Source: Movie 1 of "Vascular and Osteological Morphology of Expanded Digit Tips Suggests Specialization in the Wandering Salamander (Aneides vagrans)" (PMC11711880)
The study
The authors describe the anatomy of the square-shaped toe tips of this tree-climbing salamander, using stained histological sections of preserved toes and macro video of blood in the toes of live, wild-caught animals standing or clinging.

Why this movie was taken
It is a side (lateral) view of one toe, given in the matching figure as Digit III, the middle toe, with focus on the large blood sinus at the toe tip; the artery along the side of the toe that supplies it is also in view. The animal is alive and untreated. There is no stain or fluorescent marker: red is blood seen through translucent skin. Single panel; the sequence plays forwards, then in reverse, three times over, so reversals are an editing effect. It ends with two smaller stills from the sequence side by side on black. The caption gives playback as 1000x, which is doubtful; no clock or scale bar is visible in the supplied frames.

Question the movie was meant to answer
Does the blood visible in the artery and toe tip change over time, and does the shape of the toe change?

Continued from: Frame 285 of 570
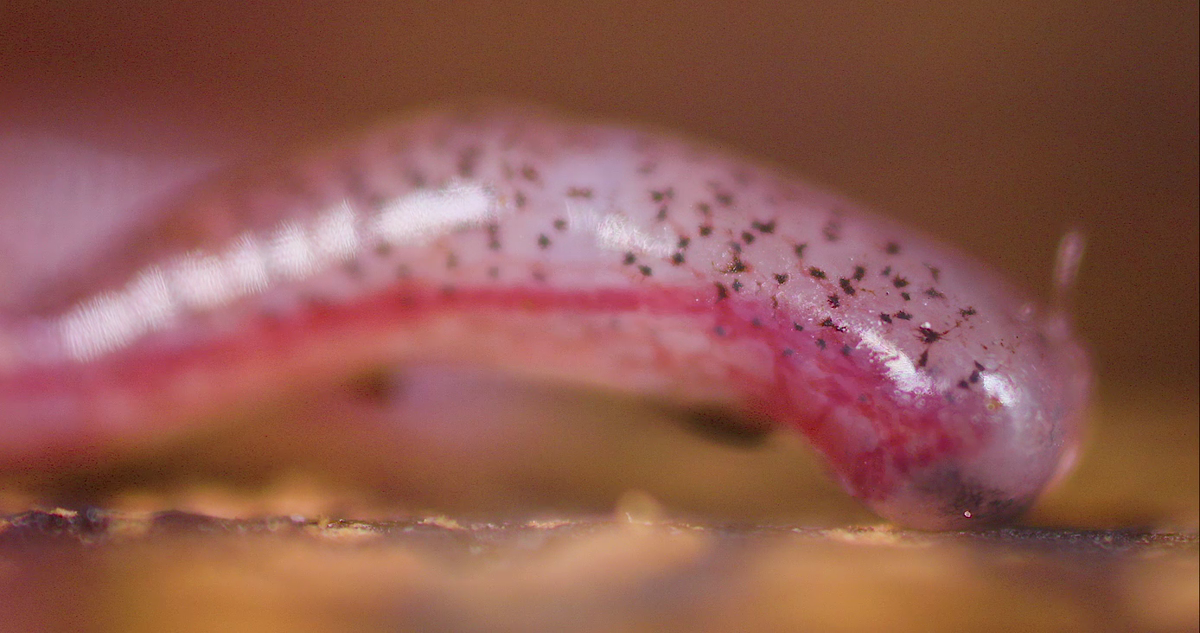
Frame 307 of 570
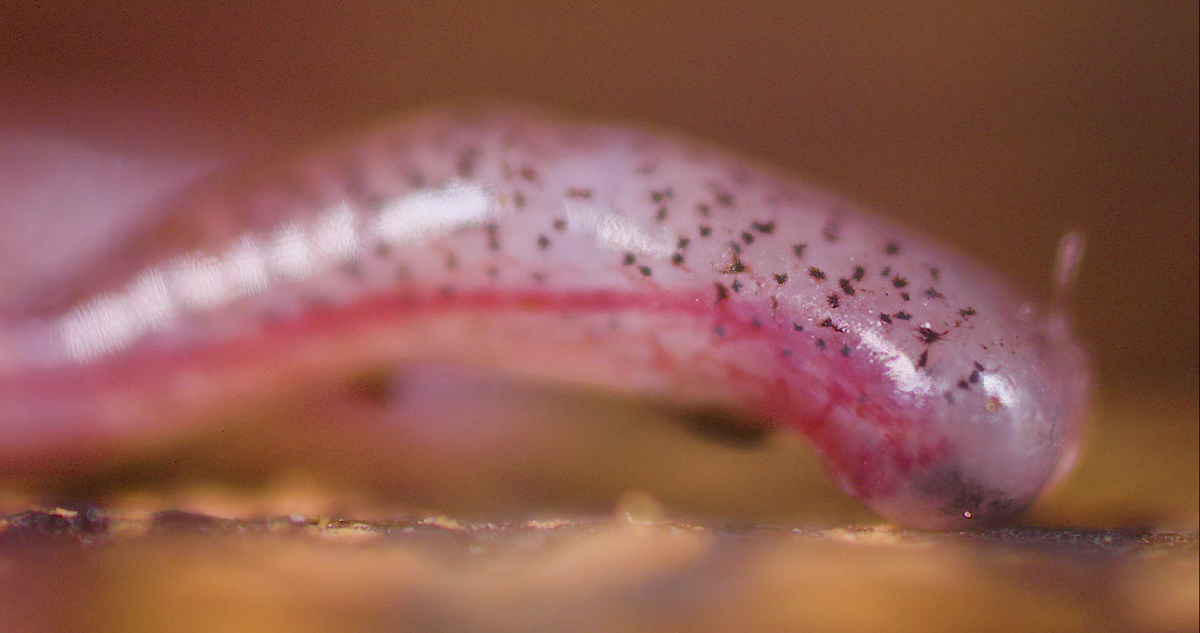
The toe is losing visible blood in playback, and the artery changes along with the sinus region. The artery's streak pales steadily by about a third of its gain and narrows slightly, and the blood-filled band toward the toe's base fades too. The flank weakens to a similar degree. The margin beside the pale end and the patches behind the contact area lose most, while the underside network nearest the artery keeps most of its blood and separates into strands around pale patches.

The streak narrows as well as fading, so the artery itself probably holds less blood, although a parallel vessel emptying just beneath it could look the same. Blood clumps still appear to move away from the tip, so this is reversed playback. In true time, the artery, flank and distal margin gain blood together onto an underside network that is already largely filled. That fits a rise in supply reaching all of them, with blood backing up as a possible addition.

The melanophores and outline show no measurable shape change from this side.

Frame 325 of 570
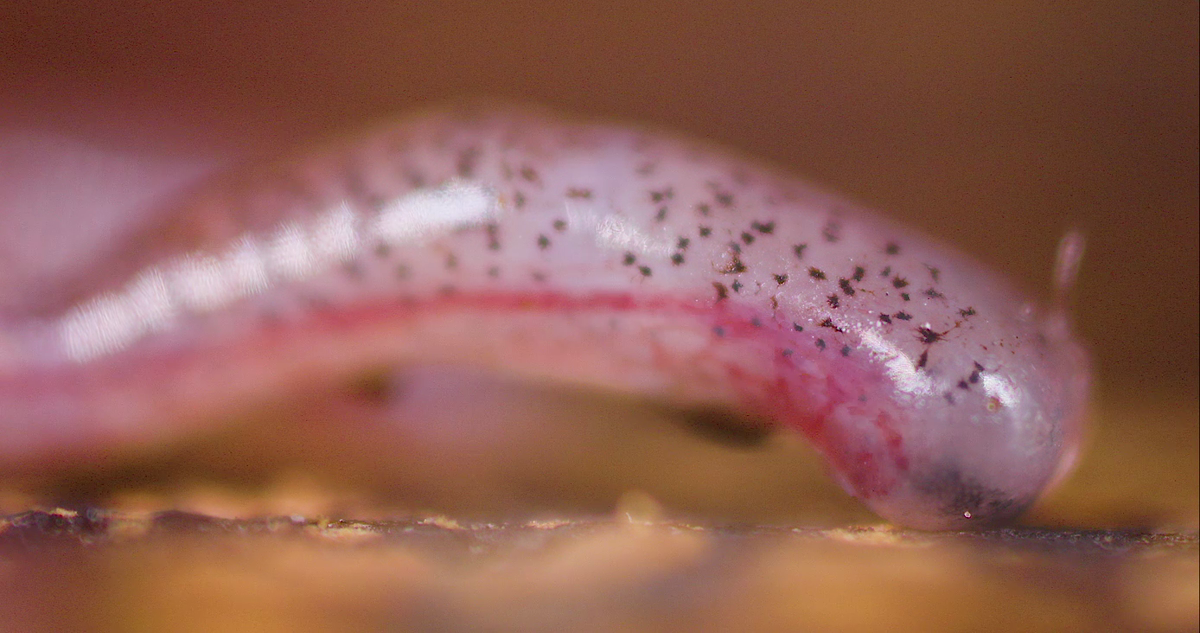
The toe's artery and its distal channels now empty together in playback. The artery's streak loses about two-fifths of its whole gain, at least as large a share as the tip does, and the band toward the toe's base fades with it. The dense patches behind the contact area shrink and pale from the contact side, and the distal margin withdraws toward the artery, leaving strands around pale rounded tissue. The flank just beyond the artery's visible end also pales, but keeps a continuous blush, and the underside network still holds about half its gain.

Blood clumps in the artery appear to move away from the tip, as reversed playback requires. In true time, blood therefore advances from the persistently filled zone near the artery toward the contact area while the artery itself is rising fast. Increased supply fits this well, and the farthest channels fill last, through distance or contact compression.

The melanophores and outline show no change of shape.

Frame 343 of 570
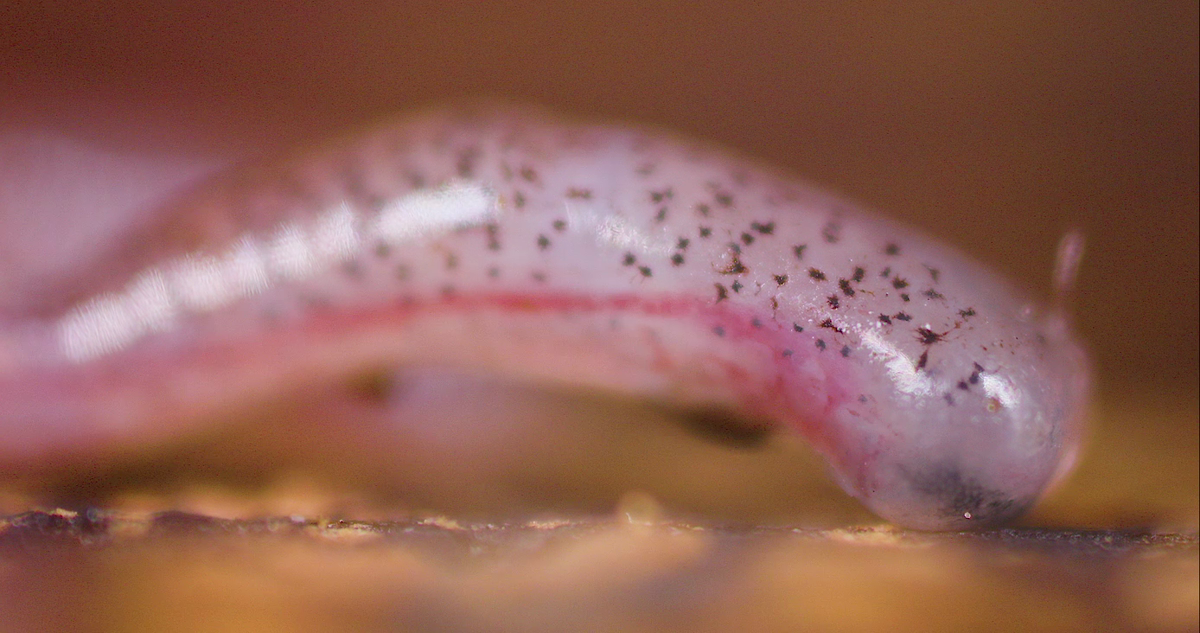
The toe tip's distal bed drains to its blood-poor state in playback, while the artery loses only the last fifth to quarter of its gain. The dense patches behind the contact area break into small isolated flecks, then almost disappear, and the underside strands thin gradually, accounting for most of the change. The blush just beyond the artery's visible end fades but persists.

Read in true time, this is the start of filling. The artery already contains blood, and its clumps move on average toward the tip even at this low level, so flow has not stopped while the farthest channels are nearly empty. What those channels hold therefore depends on more than whether the artery is flowing: resistance at their inlets, ease of drainage or compression by contact could each set it. The steady contact weakens changing load as the cause, though constant compression could still make this region the last to fill.

Melanophore spacing and outline stay the same, so near-emptying causes no visible collapse.

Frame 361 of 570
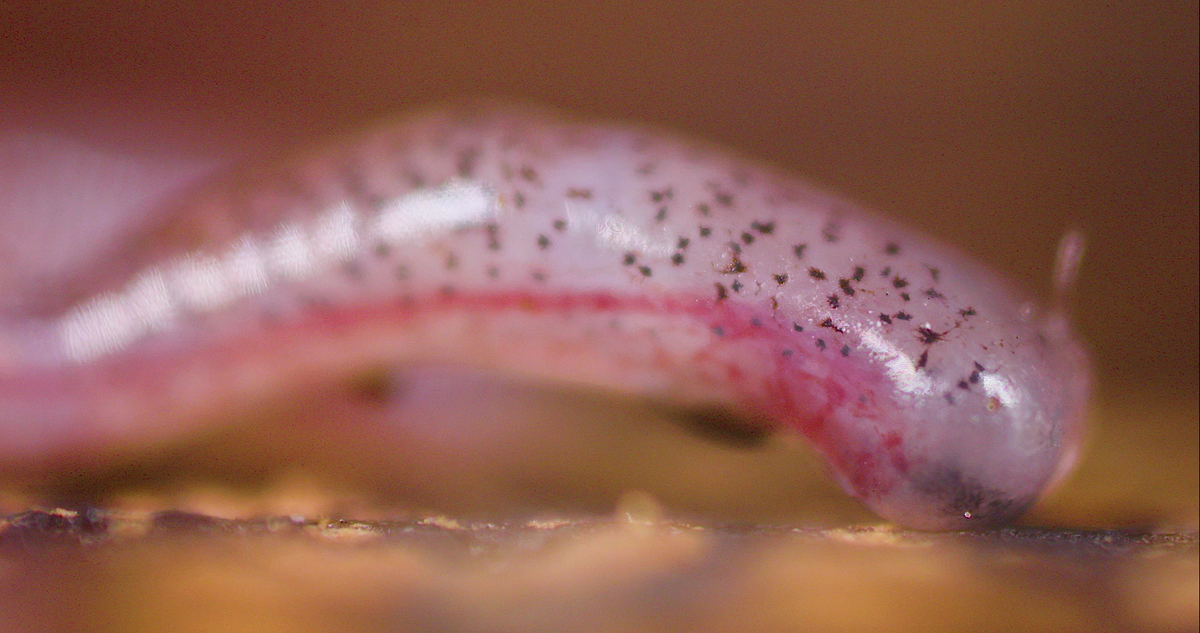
The toe tip's underside network refills from its blood-poor state well ahead of the artery. It regains about half its total gain in this interval, against about a third for the flank and a fifth to a quarter for the artery, whose streak deepens slightly without widening. Blood returns gradually around pale rounded patches and ends as patches just behind the contact area. This filling repeats the opening sequence frame for frame, so it is the third forward replay and adds no new vascular cycle.

Patches near the contact area start to redden while channels closer to the artery are still deepening, so the network fills through several connected channels at once, although the farthest parts remain the emptiest. Blood clumps in the artery again move toward the tip. A small rise in that flow, relaxing inlet vessels or restricted drainage could each fill the network before the artery looks much fuller.

Melanophore spacing and outline hold, and the extreme end stays pale, so filling again causes no measurable swelling from the side.

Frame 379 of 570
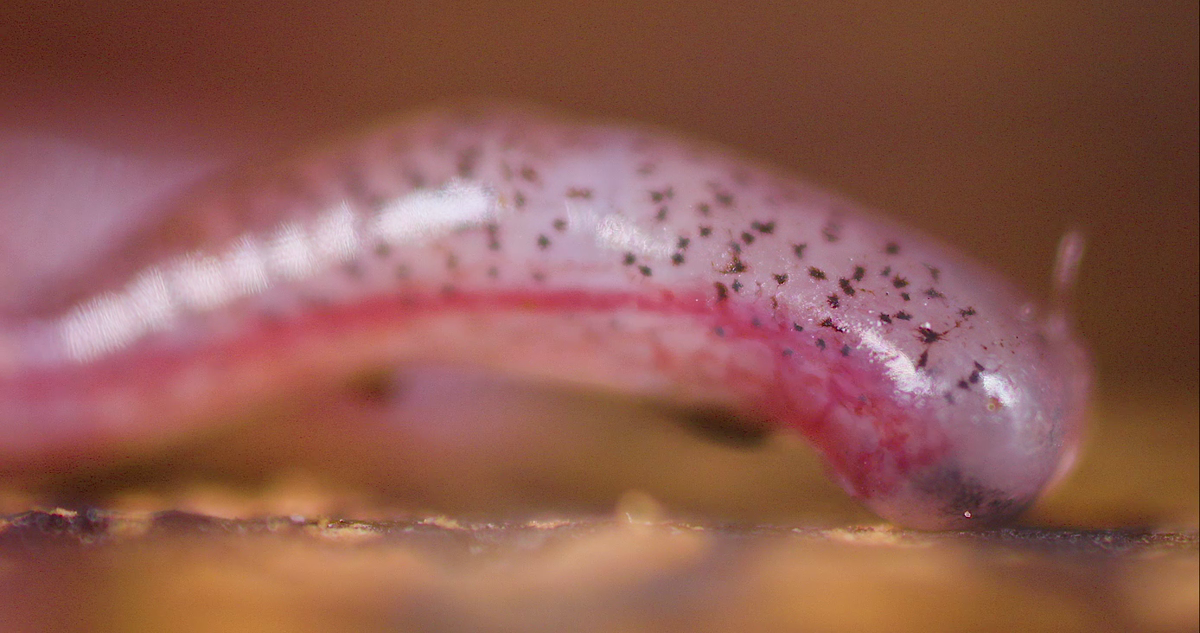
The toe tip's vascular bed passes from patchy to nearly confluent filling while the artery strengthens markedly. The artery's streak gains throughout, faster in the second half, and roughly doubles to triples the gain it started with; the band toward the toe's base rises with it. Distal strands merge around the pale rounded patches, the purple flank beneath the melanophores deepens, and the red margin spreads beside the contact area. Only the underside just beyond the artery's end is clearly ahead of the artery; the denser patches toward the contact area keep pace with it.

The extra blood is unevenly distributed: the underside between the artery and the toe's lower edge reddens only slightly, and the upper skin stays pale apart from faint strands beside the artery. The artery and distal bed take most of it, as expected if the sinus region is a large, compliant blood space receiving more supply. A uniform skin flush explains this less well.

Melanophore spacing and outline show no measurable swelling.

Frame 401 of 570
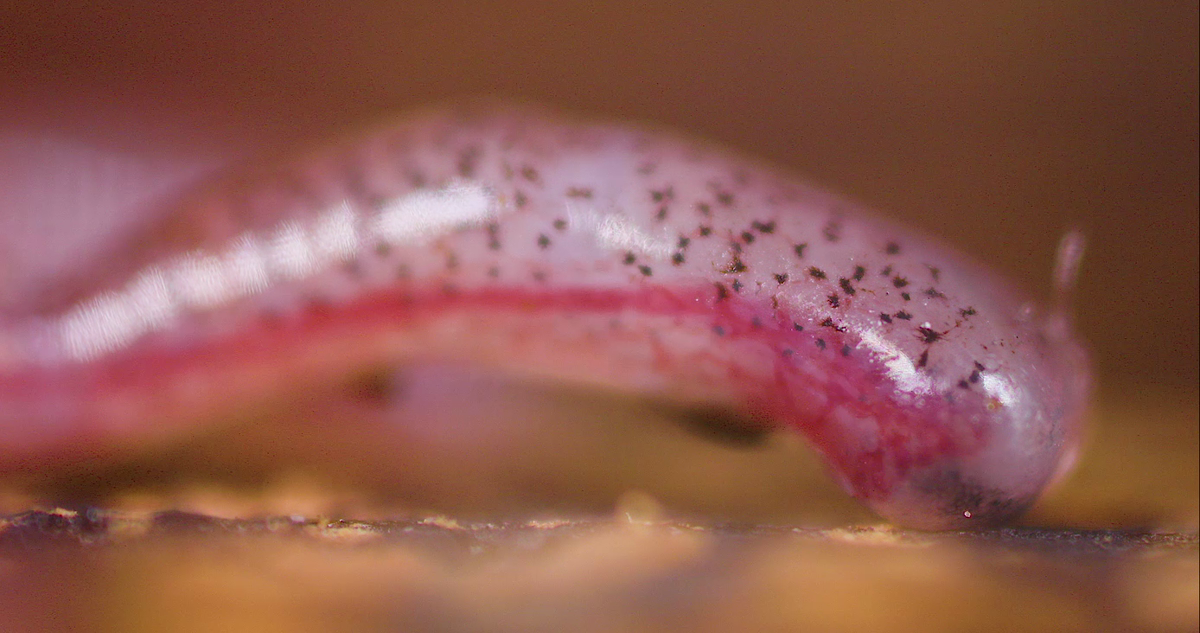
The toe tip and its artery complete most of their remaining gain together. The artery's streak adds roughly another quarter to a third of its rise and ends slightly broader, then begins to level off. The purple flank beneath the melanophores and the patches behind the contact area deepen steadily and join the artery's end more smoothly, while the underside channels, already nearly confluent, gain little. Redness extends farther beside the pale end. Fine vessels in the upper skin also fill and begin to outline pale rounded patches, so small skin vessels open after the main bed.

This phase fits a rise in supply reaching first the large, compliant spaces, probably the sinus, and then smaller or more distant vessels. Partly restrained drainage could contribute. It matches the earlier passes, so it is a replay.

Melanophore spacing and outline show no swelling. The added blood may be small, displace other fluid or raise stiffness without visible swelling, but stiffness is not measured here.

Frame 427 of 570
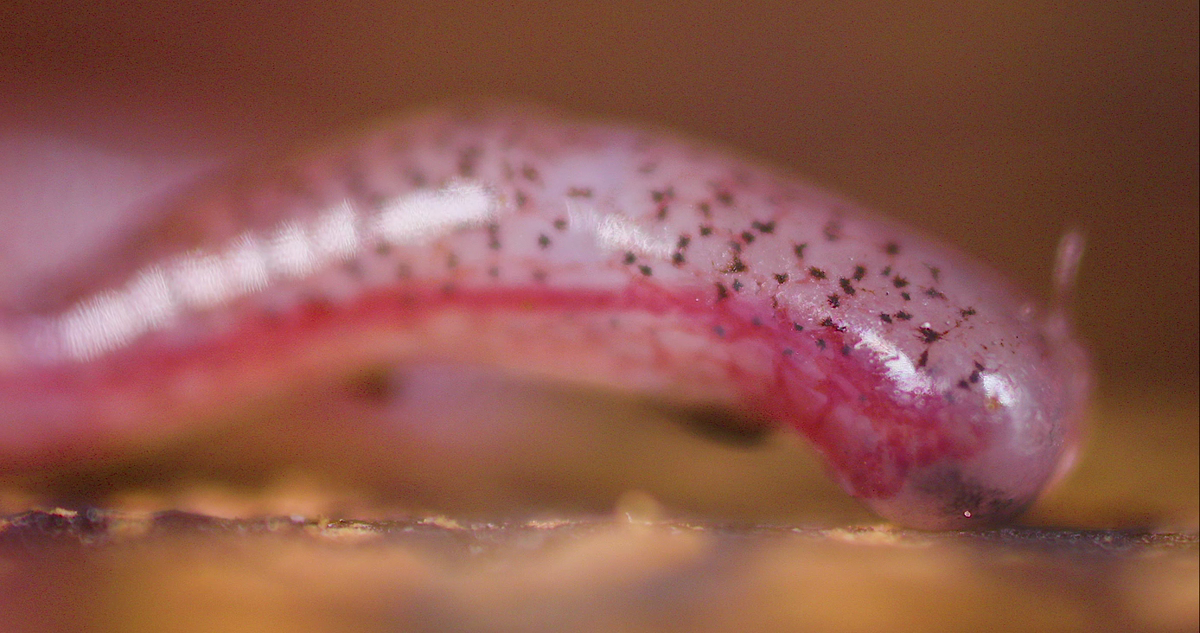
The toe tip reaches its fullest visible state early in this interval and then holds it, so inflow and drainage are nearly balanced. The artery, the flank and the network behind the contact area gain a little and level off. The latest gains are in the margin beside the pale end and in the fine vessels of the upper flank skin, now a honeycomb around pale rounded patches. Blood clumps flicker along these fine vessels and the artery, so the plateau is a perfused state and not stagnant blood. The balance could arise because the bed nears its limit of stretch, the supply has levelled off or drainage has risen.

The extreme end takes only a faint tint and the rounded patches keep their outlines. Tissue there probably holds little superficial blood, or contact keeps it compressed, although deeper blood could be hidden.

Melanophore spacing and outline show no measurable swelling in side view even with near-maximal filling.

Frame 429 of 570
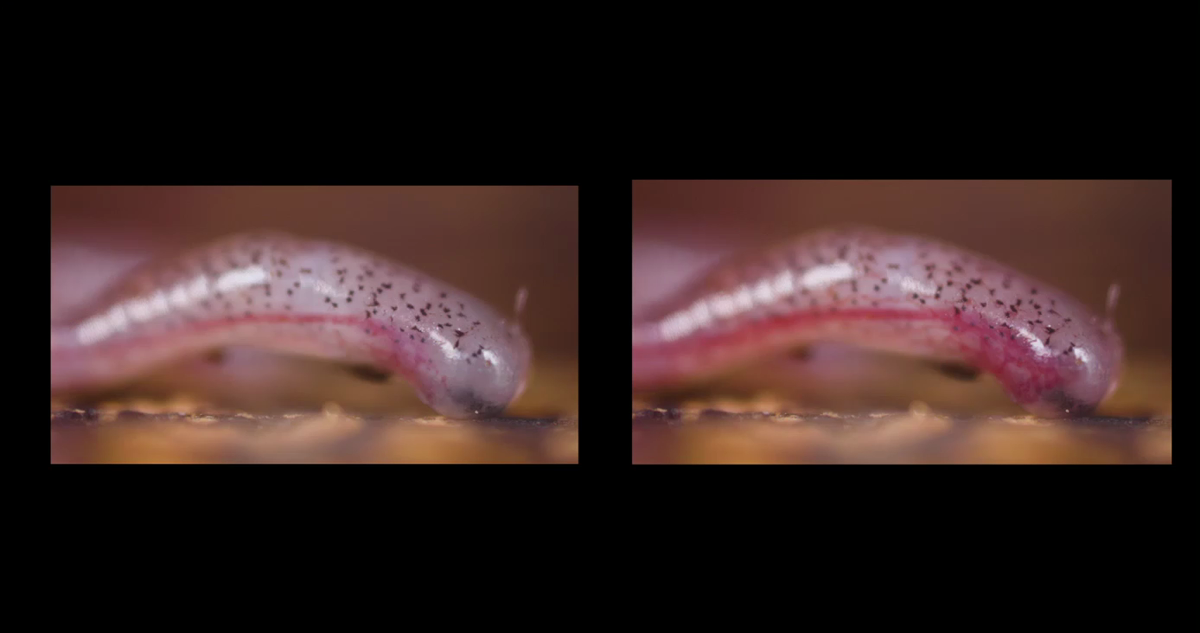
The toe's vascular bed shows its two extremes here as paired stills, so no new filling occurs. In the blood-poor state, the artery is a thin streak ending in a weak blush, and the tip beyond is grey and pale. In the blood-rich state, the artery is clearly deeper in colour and slightly broader, the underside band toward the toe's base is fuller, and the flank and underside network are engorged up to the contact area. Artery and sinus region therefore both differ in blood content. A fuller artery makes greater supply likely, with restricted drainage as a possible addition. Fine strands also appear in the upper skin, so small skin vessels share in the filling.

The right still is slightly enlarged. Allowing for that, arch, tip outline, contact and melanophore pattern match, so the large rise in blood brings no measurable side-view swelling; stiffness and widening toward the camera remain untested.

Playback stops on the filled plateau, so any true drainage of this toe remains unseen.

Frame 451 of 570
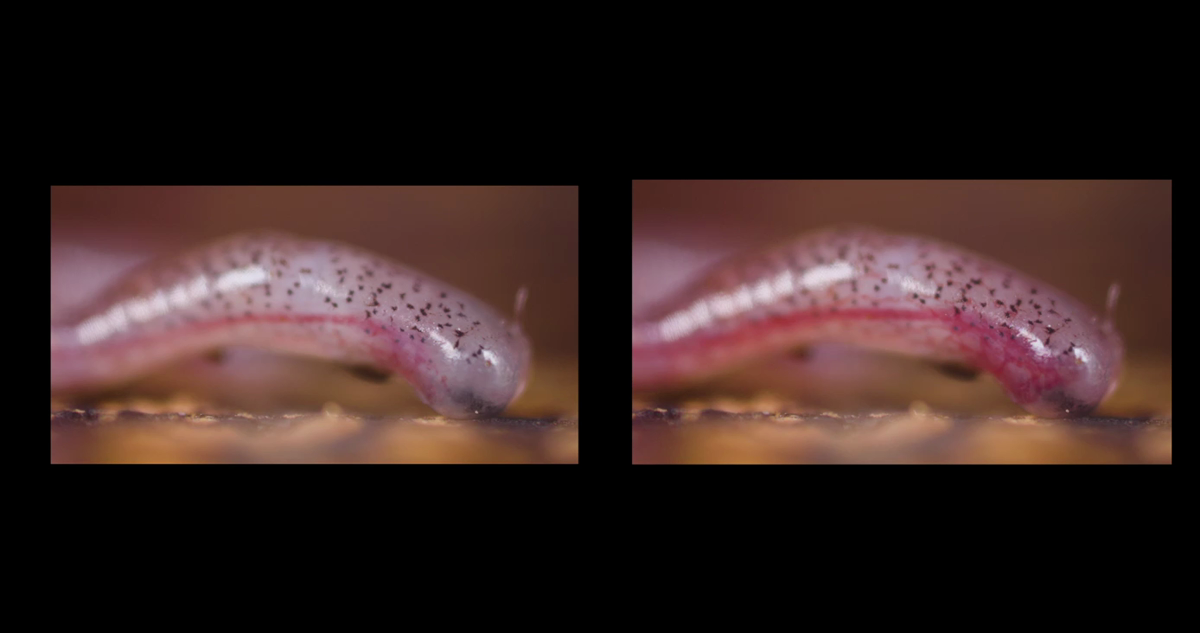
The toe's blood content does not change over this interval, because the same two stills are simply held; the steadiness says nothing about whether the full sinus would stay full or drain.

The held pair does support one point: the wood and background look closely matched between the two states, so a lighting change is unlikely to explain the redder artery and distal bed. Haemoglobin content really differs, most strongly in the artery, the underside band toward the toe's base and the network behind the contact area. That pattern fits blood being held along the supply path and in a compliant sinus region, probably through more inflow, restrained outflow or both. The stills cannot show which, nor how fast the toe moved between states, and the matching arch and contact still give no sign of side-view swelling.

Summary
The toe's artery supplies a compliant blood space in the tip, seen by haemoglobin through translucent skin. From frame 1 to about 62, blood collected first in the underside network just behind the tip (half its gain by about frame 18), then in the flank and artery (about 28–33), the patches behind the contact area (about 36), and last in the distal margin and a honeycomb of fine vessels in the upper flank skin (about 45–50). From about 62 to 86 the bed held a plateau. Frames 87–171 and 258–342 are reversed passes, and 172–257 and 343–428 are exact replays. Blood clumps in the artery move toward the tip in forward passes, by roughly two artery widths per frame, and away from it in the reversed ones. The movie therefore records one filling and no drainage or repeated cycle. From frame 429, paired stills compare the two extremes. Without a clock or scale, real duration and speed are unknown. A fuller, slightly broader, still-flowing artery favours increased supply; restricted drainage could add to it. The control mechanism is not visible. A blood-filled tip could change stiffness or contact, or aid gas exchange, but neither pressure nor grip was measured.

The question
Blood content changes: yes, clearly. The distal network and artery are weakly filled at frame 1 and near their fullest from about 62 to 108 and again around 257; the stills at 451 repeat this contrast with similar surroundings. The artery's apparent width grows only about a tenth, and part of that may be more visible blood rather than a wider vessel. Shape changes: no swelling is measurable from the side. Melanophore spacing keeps to within about 0.2%, in a view where a 1% expansion would show. The toe rises by under about half a percent of the tip's height as it fills, a shift too small and uniform to read as swelling. The movie thus answers the blood question clearly and the shape question only partly, because widening toward the camera, smaller swelling and changes under other loads remain untested.

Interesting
1. The underside just behind the tip fills ahead of the artery, but the distal margin and skin vessels fill after it (frames 1–75). Inlet vessels near the tip may relax first, followed by a larger rise in supply. The order is fairly certain, although dense blood saturates colour early; the cause is not. Arterial blood may also move faster as filling proceeds, but the estimates overlap. High-speed video or laser speckle imaging, with local vasodilators or gentle venous occlusion, could separate supply from drainage.

2. Fine skin vessels form a honeycomb that becomes visibly perfused only late (frames 35–86), with blood clumps passing around pale rounded patches. The patches may be skin glands inside capillary meshes, and the late opening may serve gas exchange. The net and its timing are clear, the identity of the patches is a guess. Matching live images to serial sections of the same toe would identify them.

3. The extreme end stays pale even near peak filling. Contact may compress its vessels, or it may hold little superficial blood. In the companion ventral movies the end beyond the pigmented band is pale too, and in Movie 3 it remains largely so as the toe lifts, which weakens compression as the whole explanation. Filming from below while varying measured contact force would test it further; optical coherence tomography could reveal hidden depth.

